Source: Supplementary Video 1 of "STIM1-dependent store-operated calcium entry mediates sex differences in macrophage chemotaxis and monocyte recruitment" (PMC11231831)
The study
The authors grow macrophages from the bone marrow of male and female mice, film them in a gradient of the chemoattractant complement component 5a (C5a), and ask whether sex, inflammatory state and store-operated calcium entry affect their movement.

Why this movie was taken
It is an example recording from the chemotaxis assay, here with cells from a male; Video 2 is the female counterpart. The caption does not give genotype or inflammatory state. Cells sit on fibronectin in the central chamber of a µ-Slide, between a reservoir with 20 nM C5a and one without; which side holds C5a is not stated. Left panel: unlabelled transmitted-light images (10x objective). Right panel: the same field with FastTrack AI tracking: red numbers are cell identifiers, yellow dots mark detected cells, coloured lines are tracks; colours report no molecule. One image every 2 min; the printed clock runs from 00:00 to 07:18 (hours:minutes, judging by the interval). Scale bar 50 µm.

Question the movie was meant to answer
How do male macrophages move in a C5a gradient, and is their movement related to the gradient's direction?

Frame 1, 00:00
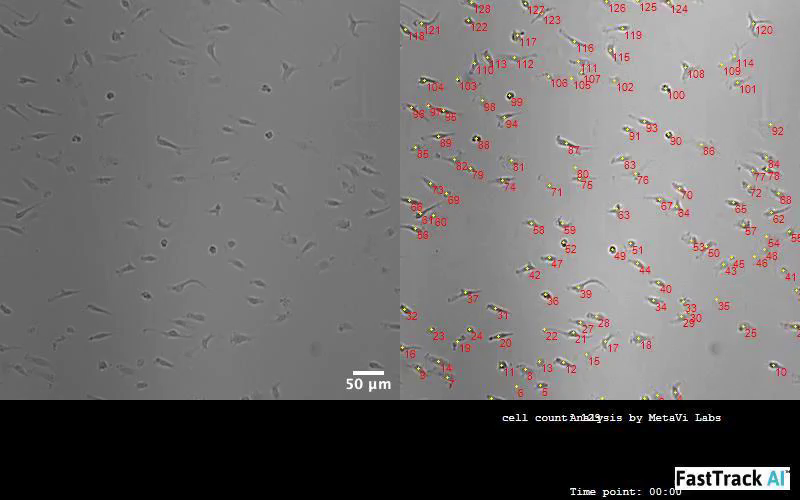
These are bone-marrow-derived macrophages from a male mouse, crawling on fibronectin between a reservoir with C5a and one without. In macrophages generally, C5a binds the Gi-coupled receptor C5aR1. The receptor activates PI3K and Rac, which drive actin polymerisation and push out a leading lamellipodium, while integrins grip the fibronectin and myosin contraction pulls in the rear. Receptor signalling also releases calcium from the ER, and the emptied stores open STIM-gated Orai channels (store-operated calcium entry), whose role in this movement the study tests. A cell that reads the gradient should bias its displacement along it, whereas C5a acting only as a stimulant would raise speed without a preferred direction.

At the start, most of the more than 120 numbered cells are already attached and spread. Many are elongated, with a thicker body drawn out into a thin process, as in cells 87 and 39; these processes may be tails, but only movement will show which end leads. A minority, such as 49, 90 and 99, are round and compact, so probably weakly adherent, unspread or dying. Many long axes are roughly parallel, which could reflect early gradient sensing but also flow during loading or earlier alignment. No tracks exist yet, so direction and speed remain open.

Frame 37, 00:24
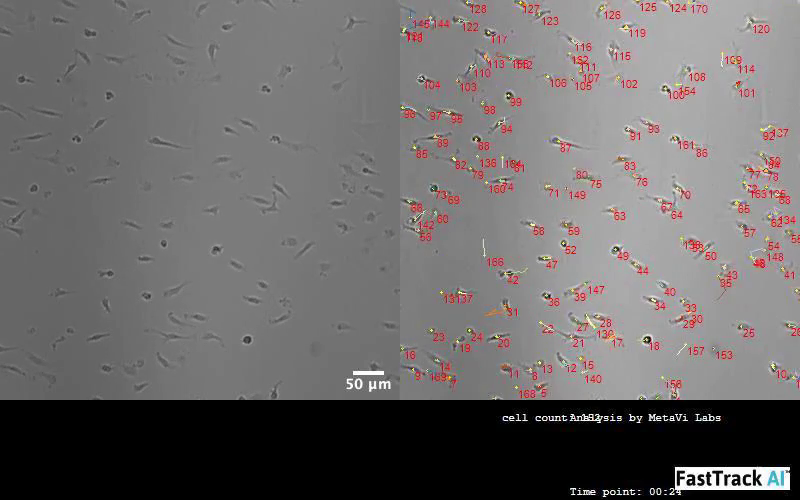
The macrophages keep remodelling their shape, but few travel far: over 24 minutes most shift by less than a body length. Cell 42 is an exception, carrying its body about 30 µm. Cell 87 settles which end leads. Its thick body advances about 10 µm while the process behind it lengthens, so that process is a tail, probably still held by integrins. Cell 39 shows the next step, drawing in its long curved tail within about 8 minutes; in migrating cells generally, this needs myosin contraction and adhesion release.

Cells 18, 73 and 104 go from spread to round, 104 keeping a short tail; 18 does so by 00:08 and stays round, which could be pre-mitotic rounding, partial detachment or dying, with no division seen. Cell 90 (now 161) stays dark and lobed, with a small round fragment separating and rejoining at about 00:12–00:18, as a blebbing, dying cell might. Cells 52, 88 and 99 stay round.

One neighbour reacts to such a cell. The flattened cell 51 closes its gap to round 49 from about 00:18 and lies folded against it by 00:24. Macrophages in general seek out and ingest dying cells (efferocytosis), so 51 may be probing a corpse, although chance contact is possible.

Short tracks point various ways, and cell 31 swings to a new orientation, so no shared bias shows yet. The rising identifiers look like new or duplicate detections rather than proliferation.

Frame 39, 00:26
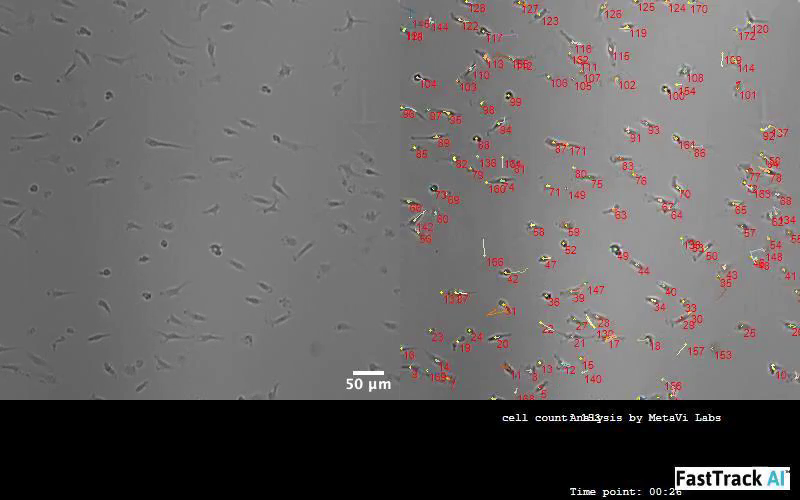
The macrophages mostly stay in place, but two of the round cells change. Cell 18, dark and round since 00:08, loses its dark contrast in this single two-minute step and leaves a pale body at the same spot with about half the area (roughly 350 to 190 µm²). Re-spreading would be expected to be slower and to enlarge the footprint, and this remnant is smaller than the cell was when spread at the start. Rupture of a dying cell, which would empty it of refractive contents, fits better; detachment that leaves a residue would look similar. No division is seen.

Cell 49 appears to bulge on one side, but the extra profile belongs to cell 51, which has now curled around it so that two bodies lie together. This looks more like a macrophage handling a round cell than like 49 making its own protrusion or bleb. In macrophages generally, Rac-driven actin extends a phagocytic cup around such a target.

Cell 87 broadens its front and advances a few micrometres while its tail trails behind, consistent with Rac-driven lamellipodial growth. The new identifier 171 sits on that tail, supporting duplicate detection rather than proliferation. Cells 83 and 63 also extend toward the side 87 is heading for. That is only a hint of shared direction: two minutes and three cells cannot establish chemotaxis.

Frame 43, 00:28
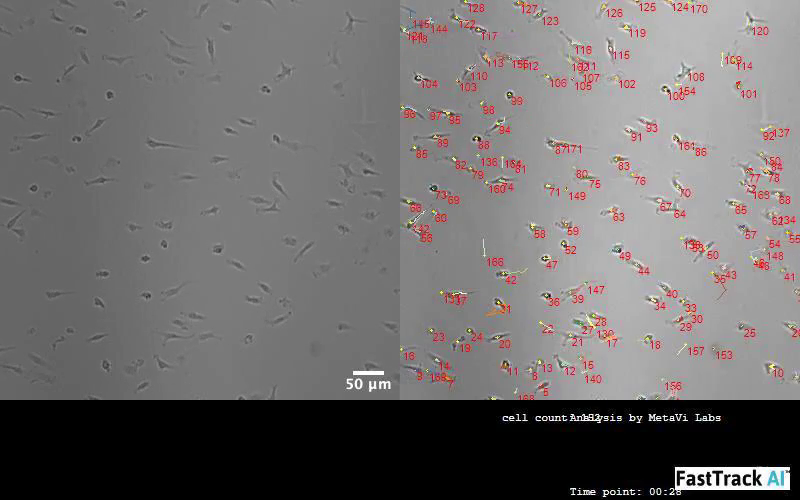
The macrophages are mostly changing shape rather than travelling, with protrusion and rear retraction occurring at different times in different cells. Cell 108 opens from a compact, poorly resolved form into one with several distinct arms, so it probably has competing actin-rich protrusions and no single dominant front. Cell 67 draws out a process and 63 pushes its leading end forward by about 5 µm, while 83 shortens from behind with its front almost stationary, as expected if myosin pulls in the rear.

Cell 49 loses much of its dark, round profile because cell 51 now lies across it. Its neighbour 52 stays dark and round, so a field-wide focus change is unlikely. The movie does not show whether 49 is inside 51, beneath it or merely bound to its surface. Binding of a dying cell by a macrophage is the most economical reading, since 51 crawled to it first; accidental overlap remains possible.

Cell 87 keeps its long tail, but its front narrows and barely advances, so the broadening seen at 00:26 was not sustained. These pulses give no clear evidence of movement biased along the gradient.

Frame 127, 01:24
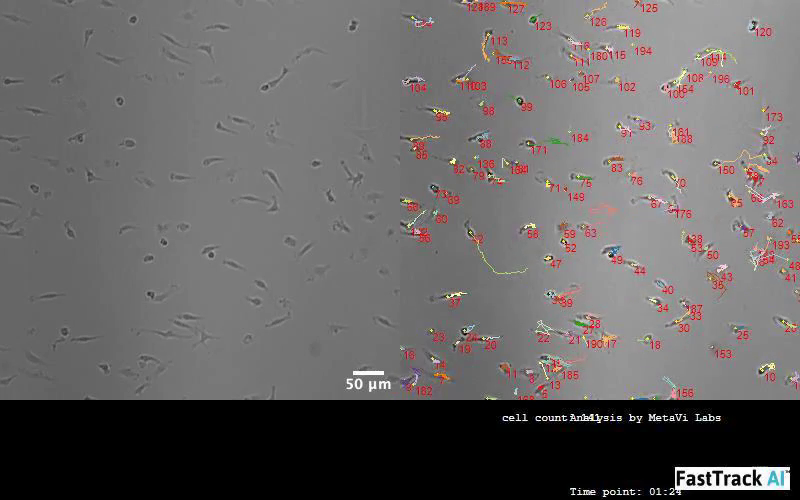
Some macrophages now turn protrusion into real displacement, in bursts. Cell 42, already moving, covers a further 60 µm or so by about 00:56 while its path curves, then slows. Cell 150 makes a similar run late in the interval. Cell 87, now labelled 171, shortens and loses its long tail, ending roughly 40 µm farther along its original heading. Rear adhesion was probably holding it back until myosin contraction and integrin release freed the tail.

Cells 12, 39, 42, 89, 150 and 171 all shift toward the same broad side. Bulk drift is unlikely because 47, 52 and the remnant of 18 stay put. This strengthens the hint of gradient sensing, but 113 runs almost at right angles, the track of 63 loops back and most cells remain local.

Other macrophages are drawn to round cells. Cell 94 reaches 88 by about 00:42, 39 reaches 36 by about 00:46 and 108 reaches 100 by about 01:06; each then holds a dark body, as 51 still holds 49. Cell 90 resolves into two small dark bodies at 00:42, and both fade over pale cell 86 by about 01:24, so they were probably fragments taken up or broken down. This resembles efferocytosis, in which BMDMs recognise phosphatidylserine on dying cells through receptors such as MerTK and Tim-4 and need Rac1 to ingest them (PMC6396166); nothing here labels those steps. Cells 120 and 123 round up from spread shapes.

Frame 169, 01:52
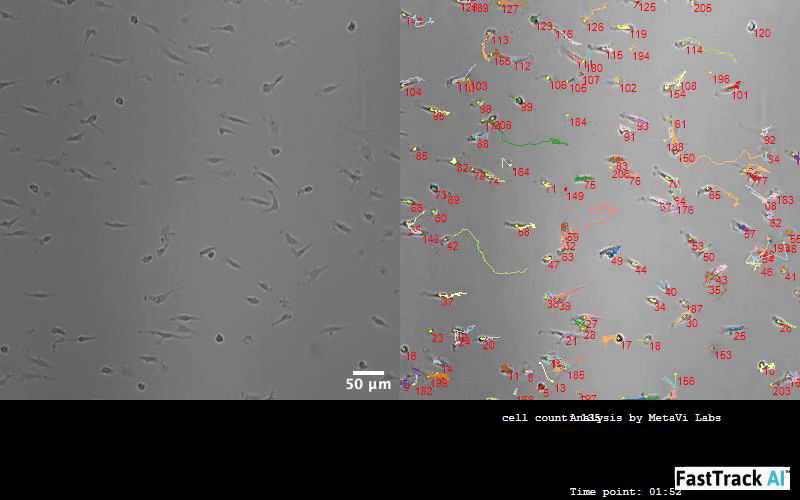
More macrophages now sustain migration instead of only pulsing in place, and most of the travellers share a heading. Cells 42, 58, 65, 114, 150 and 171 all advance toward the side favoured earlier, 58 only slightly. Cell 150 gains roughly 70 µm, and 42 bends back onto that heading after its detour. Non-movers such as 47, 99 and 120 again argue against bulk drift. Repeated return to one heading fits Gi–PI3K signalling that steadily favours one front, so chemotaxis gains support, though cells picked for moving are not the population and the C5a side is unknown.

Cell 171 covers about 70 µm but turns steeply aside from about 01:38 as it nears 88. It may be deflected by contact, or its dominant protrusion may have switched. Cell 63 heads toward 59, 52 and 47, where crowding makes identities uncertain.

The cells holding dark bodies process them. The body of 100 fades at the front of its partner between about 01:30 and 01:42, and that of 88 between 01:44 and 01:46, while the partners stay spread and motile. The body of 36 dims at 01:36, although 39's front darkens again briefly near 01:50. Ingestion followed by breakdown would explain this, but rupture of a dying cell on the surface would too.

Cell 17 pulls in its arms and is dark and round by about 01:38, remaining so with no division visible; adhesion loss, dying or pre-mitotic rounding are all possible.

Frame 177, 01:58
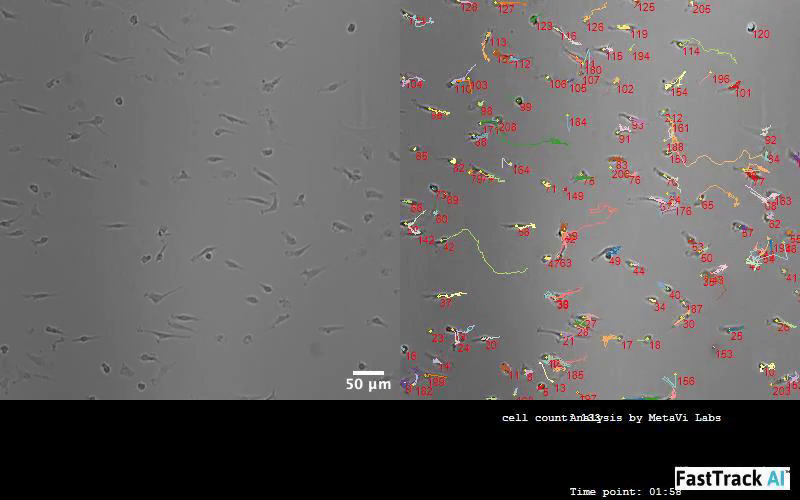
The macrophages keep alternating between short runs, pauses and turns, so directional migration continues but not smoothly. Cells 114 and 150 each gain about 10 µm along the shared heading, while 42 and 58 barely move. Cell 65 covers roughly 20 µm in six minutes but veers oblique to that heading. Its front probably reoriented as Rac activity shifted along the edge, so polarity is biased rather than locked. Cell 67 stretches a long process toward the favoured side before its body follows, and the flattened cell holding 49 lengthens the same way while the dark body stays at its flank.

Cell 171 stalls beside 88, and 63 stops on reaching 47. Both fit contact-induced slowing, although crowding makes 63's identity uncertain.

Cell 17 probably dies. It stays dark and round through 01:56, then within two minutes is a pale remnant of less than a third of that area (roughly 290 to 90 µm²) at the same place. Spreading would enlarge the footprint, so rupture of a dying cell, or detachment leaving a residue, explains this better. Cell 18 changed in the same way at 00:26. With about 18 minutes of rounding and no daughters visible, mitosis is unlikely.

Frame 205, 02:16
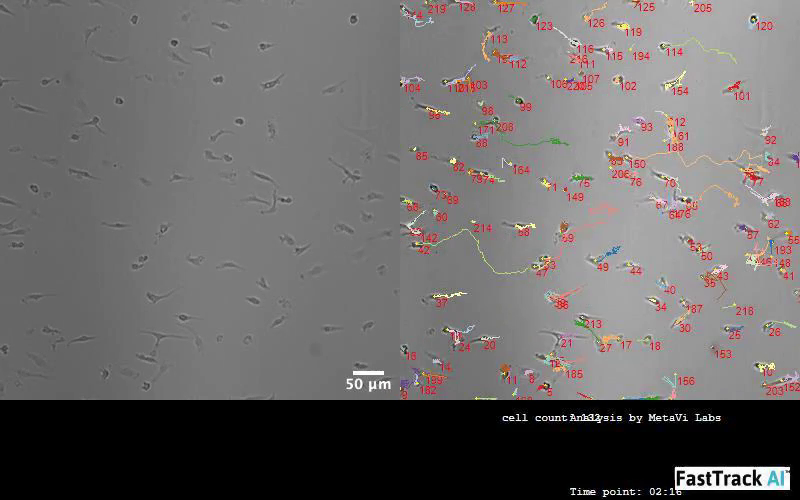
The macrophages with an established front keep using it: after pausing, several resume along the shared heading. Cell 150 covers about 60 µm in 18 minutes, 42 restarts and gains about 40 µm, and 114 adds about 25 µm. A pause therefore need not erase polarity. Sustained C5aR1 signalling could reselect the same front, but a cell's own polarity memory would do so too.

The pair labelled 49 changes state. The dark round body, held by its flattened partner since about 00:24, abruptly loses contrast between 02:06 and 02:08 and persists for some minutes as a pale, rounded profile within or against the partner, which shifts by roughly 15–20 µm. The captive has probably ruptured, or been taken inside and begun to break down; transmitted light cannot separate the two. The spreading and crawling belong to the partner, so they do not show that the round cell recovered.

Cell 150 slows as it reaches 83, and 65 becomes compact on meeting 67, while 171 remains stalled beside 88. Contact may locally suppress protrusion, although spontaneous pausing is possible.

The bias is not universal: 116 shifts largely against the heading and ends round. Cell 93 also rounds; neither visibly divides.

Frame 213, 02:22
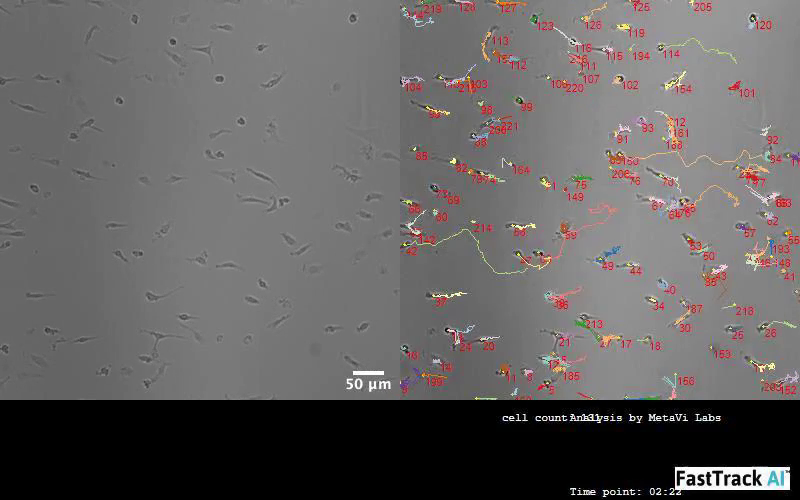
Cell contact need not end migration: the pair 47/63 now separates. The cell numbered 47 leaves its neighbour by roughly 25 µm in six minutes along the shared heading, while 63 stays compact near the meeting place. C5a sensing could select that front, but so could contact inhibition of locomotion, because here the direction away from 63 coincides with the heading. The tracker may also have swapped the touching cells, so the traveller could be 63 simply continuing. Either way, 47 can no longer serve as a fixed reference.

Cell 150 closes the last 10–15 µm to 83, and both are compact side by side, consistent with contact quieting its front. Cell 42 adds about 20 µm along the heading, and 67 extends its process that way with its body lagging, as if protrusion again precedes traction.

The cell tracked as 171 changes identifier beside 88 while elongating and shifting slightly, so its long stall may be ending. Most other macrophages barely move, so the bias still rests on a minority.

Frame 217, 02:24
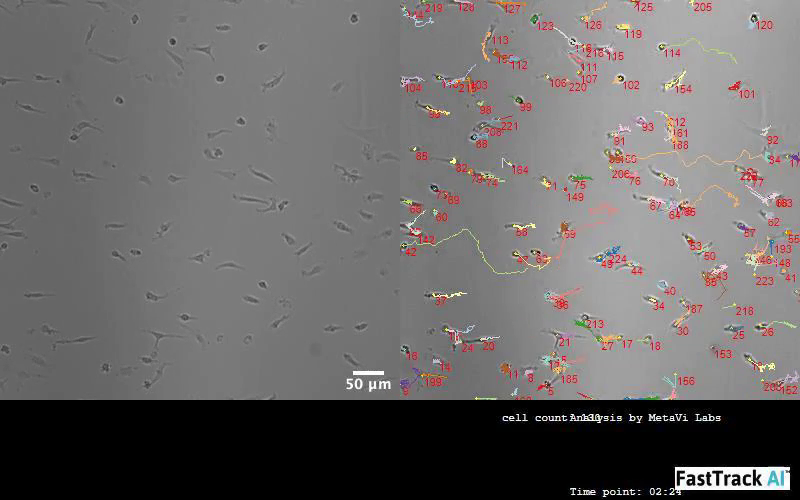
Little changes in two minutes: most macrophages hold position, and the few shifts are only a few micrometres. Cell 67 is the clearest case. The tip of its long process moves roughly 5 µm farther along the shared heading while its body lags, so its front persists despite contact with 64 and 65 behind it. Actin-driven extension probably still outpaces traction on the body.

Cells 150 and 83 remain compact and touching, so the slowing after contact continues. Compact 63 now edges about 4 µm in the direction 47 took. Mutual repulsion should have sent 63 the other way, so this slightly favours a shared cue over contact inhibition, though such a shift is near tracking error. Cell 42 pauses at the edge of the field.

Identifier 224 appears over the trailing part of 49, which stays in place and shows no division, so it is probably another duplicate detection. The shared bias is neither strengthened nor weakened overall.

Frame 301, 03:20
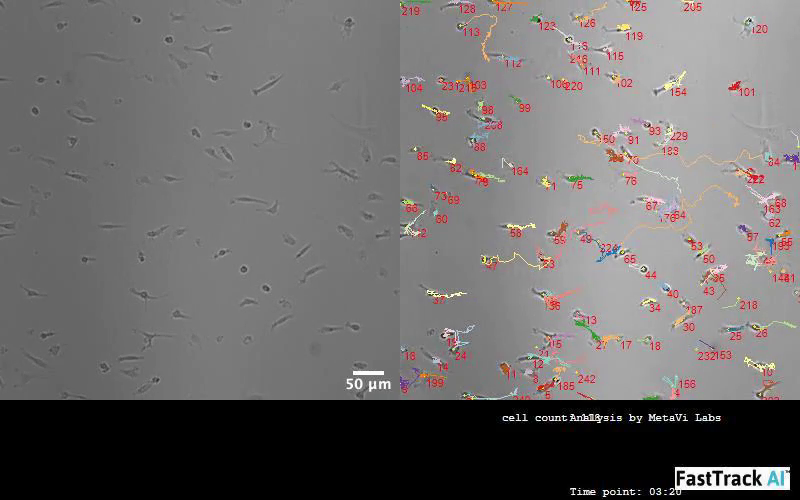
More macrophages now turn onto the shared heading, and brief contact does not stop all of them. Cell 150 leaves 83 by about 02:34 and gains roughly 50 µm along the heading, so its front escaped a local block. Past 02:52, however, it doubles back by about 25 µm, showing that even a strongly biased polarity can flip.

Cell 70, little noticed before, advances about 65 µm to reach 83. Cell 65 breaks from its cluster and covers over 100 µm obliquely forward, if the tracker followed it correctly. Cell 113, once travelling crosswise, turns onto the heading in a late run. Such recruitment is better explained by C5aR1 gradient sensing than by initial polarity memory alone, although the C5a side remains unknown. Cell 47 gains another 50 µm or so while slowing, but 63 ends near the meeting site. Cell 67 keeps its process without moving its body: protrusion alone is insufficient.

Round cells meet two fates. Those of 73 and 99 collapse in place into pale remnants at about 02:30 and 03:02, as expected of rupture. Others are attended: the macrophage labelled 49 moves off at 03:08–03:12 and leaves a pale remnant behind, so it did not keep all of its captive, while a spread cell (233) reaches round 120 by about 03:14 and wraps it. Cell 44 rounds without visible division.

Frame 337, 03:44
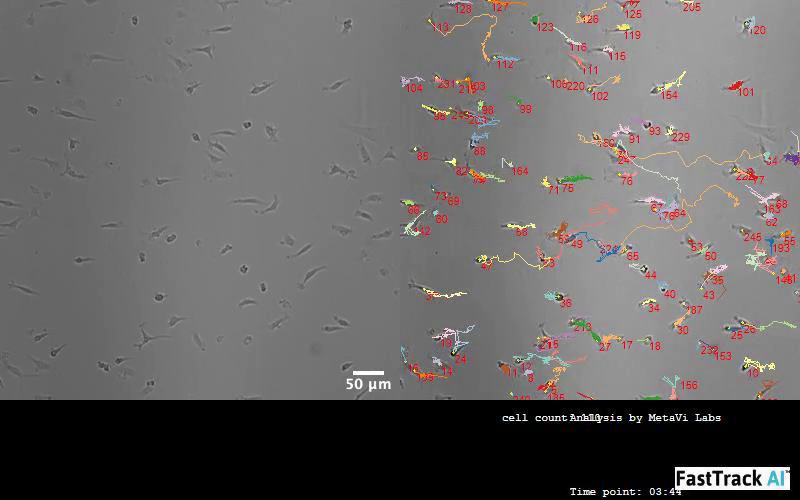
Directional migration continues in a few macrophages, while most others pause, reshape or stay in contact. Cell 113 gains about 50 µm along the shared heading, so its turn from crosswise movement has become a sustained run. Cell 102 contracts to a compact body, then travels roughly 35 µm the same way, showing that compaction can precede a new front. Cell 37 adds about 20 µm. These recruits strengthen the case for C5aR1-biased front selection, but the C5a side is still unknown.

Cell 49 advances until it meets 59 and then stops, while 70 stays with 83 after reaching it, so contact repeatedly stalls travellers. Cell 67 still fails to move its body behind its process.

Cell 36 goes the other way: it withdraws its arms and rounds by about 03:40, shifting some 25 µm against the heading. Myosin contraction toward a remaining rear adhesion could explain this, although the tracker changes its track here. Cell 44 stays round without visible division.

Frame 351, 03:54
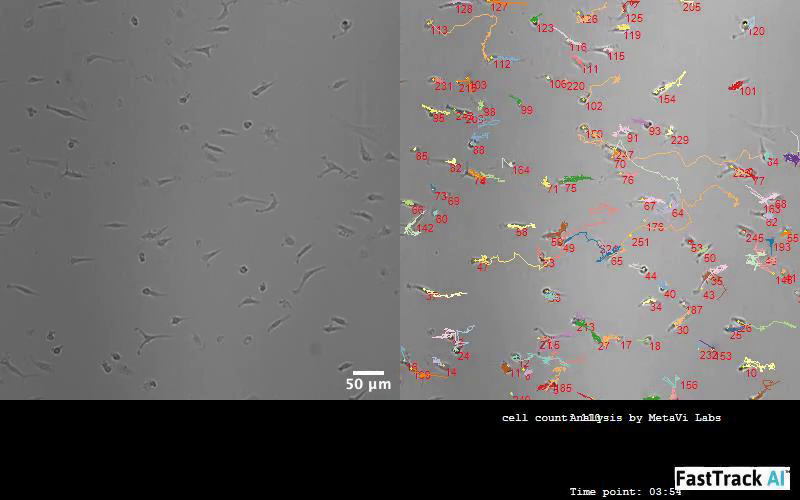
Some stalled or rounded macrophages rebuild a front and resume along the shared heading. Cell 36 is clearest: it stays dark and round until about 03:48, then elongates and carries its body roughly 20 µm along the heading, leaving a thin tail. Its rounding was therefore reversible and lasted only about ten minutes without division, so it was probably a contractile reset rather than death or mitosis. The new front forms opposite to its recent drift, which persistent polarity explains poorly and renewed C5aR1–PI3K–Rac bias explains better, though one cell cannot exclude chance.

Cell 150, which had doubled back, now gains about 20 µm with the heading, though obliquely. Cell 65 opens from compact to elongated while advancing a similar distance. Cell 102 keeps moving but veers largely crosswise, so the bias remains loose.

Cells 49 and 70 remain in contact with 59 and 83, and 44 stays round. Identifier 251 appears on 65's old path with no distinct cell, so it is probably a false detection.

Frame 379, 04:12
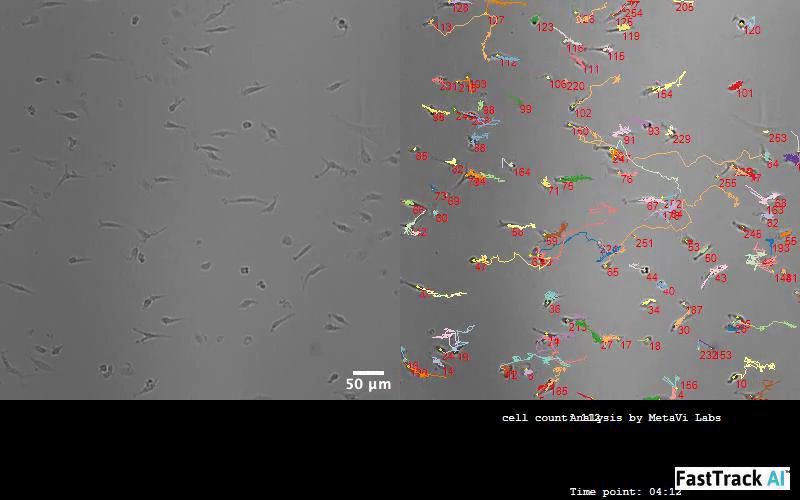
Contact again pauses the macrophages without ending their migration. Cell 49 slides off 59, where it had stalled, moves roughly 30 µm obliquely along the shared heading, and meets 63 by about 04:02. The two then form a compact cluster in which their identities become unreliable. A persistent gradient cue could have reselected the front, but repulsion from 59 could also explain its departure.

Cell 150 opens from compact to elongated and gains about 15–20 µm along the heading, with a tail behind it, as if a single Rac-driven front has become dominant again. Cells 102 and 10 advance roughly 20–30 µm, both obliquely, so the bias remains loose.

Cell 36 weakens the earlier reading of a resumed run: it loses its elongated form and ends compact, displaced mostly crosswise, so its new front was transient. Cell 65 also becomes compact after elongating, and 113's run stops. Cells 70 and 83 remain together, and 44 stays round.

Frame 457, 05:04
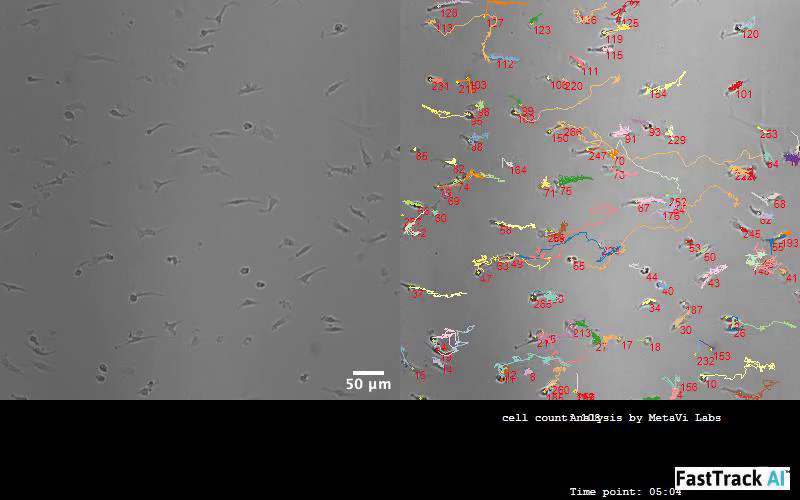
Macrophages that had stalled or gone compact are restarting, mostly along the shared heading, so migration becomes more sustained. Cell 102 straightens from its crosswise veer and covers roughly 95 µm (nearly 2 µm/min), ending at the pale remnant of 99. Cells 65 and 10 each gain about 50 µm, 150 about 30 µm. Cells 44, 40 and 101 stay put, so this is not drift.

Cell 36 moves again with its body leading and a long tail behind: its front was lost, then rebuilt in the same direction. Repeated recovery of one heading fits C5aR1-biased Rac activation better than polarity memory alone, although the C5a side remains unknown.

Contacts also give way. An elongated cell (247) leaves the 70/83 pair by about 30 µm, and one or both of the cells labelled 49 and 63 advance some 45 µm toward 47. The track of 95 runs about 55 µm against the heading, but an elongated neighbour had moved onto 95's position by about 04:30, so an identity swap is possible.

Round cells continue to be lost: 123 shrinks to a speck between about 04:42 and 04:58, while the macrophage wrapped around 120 still holds a dark body. Many cells remain local.

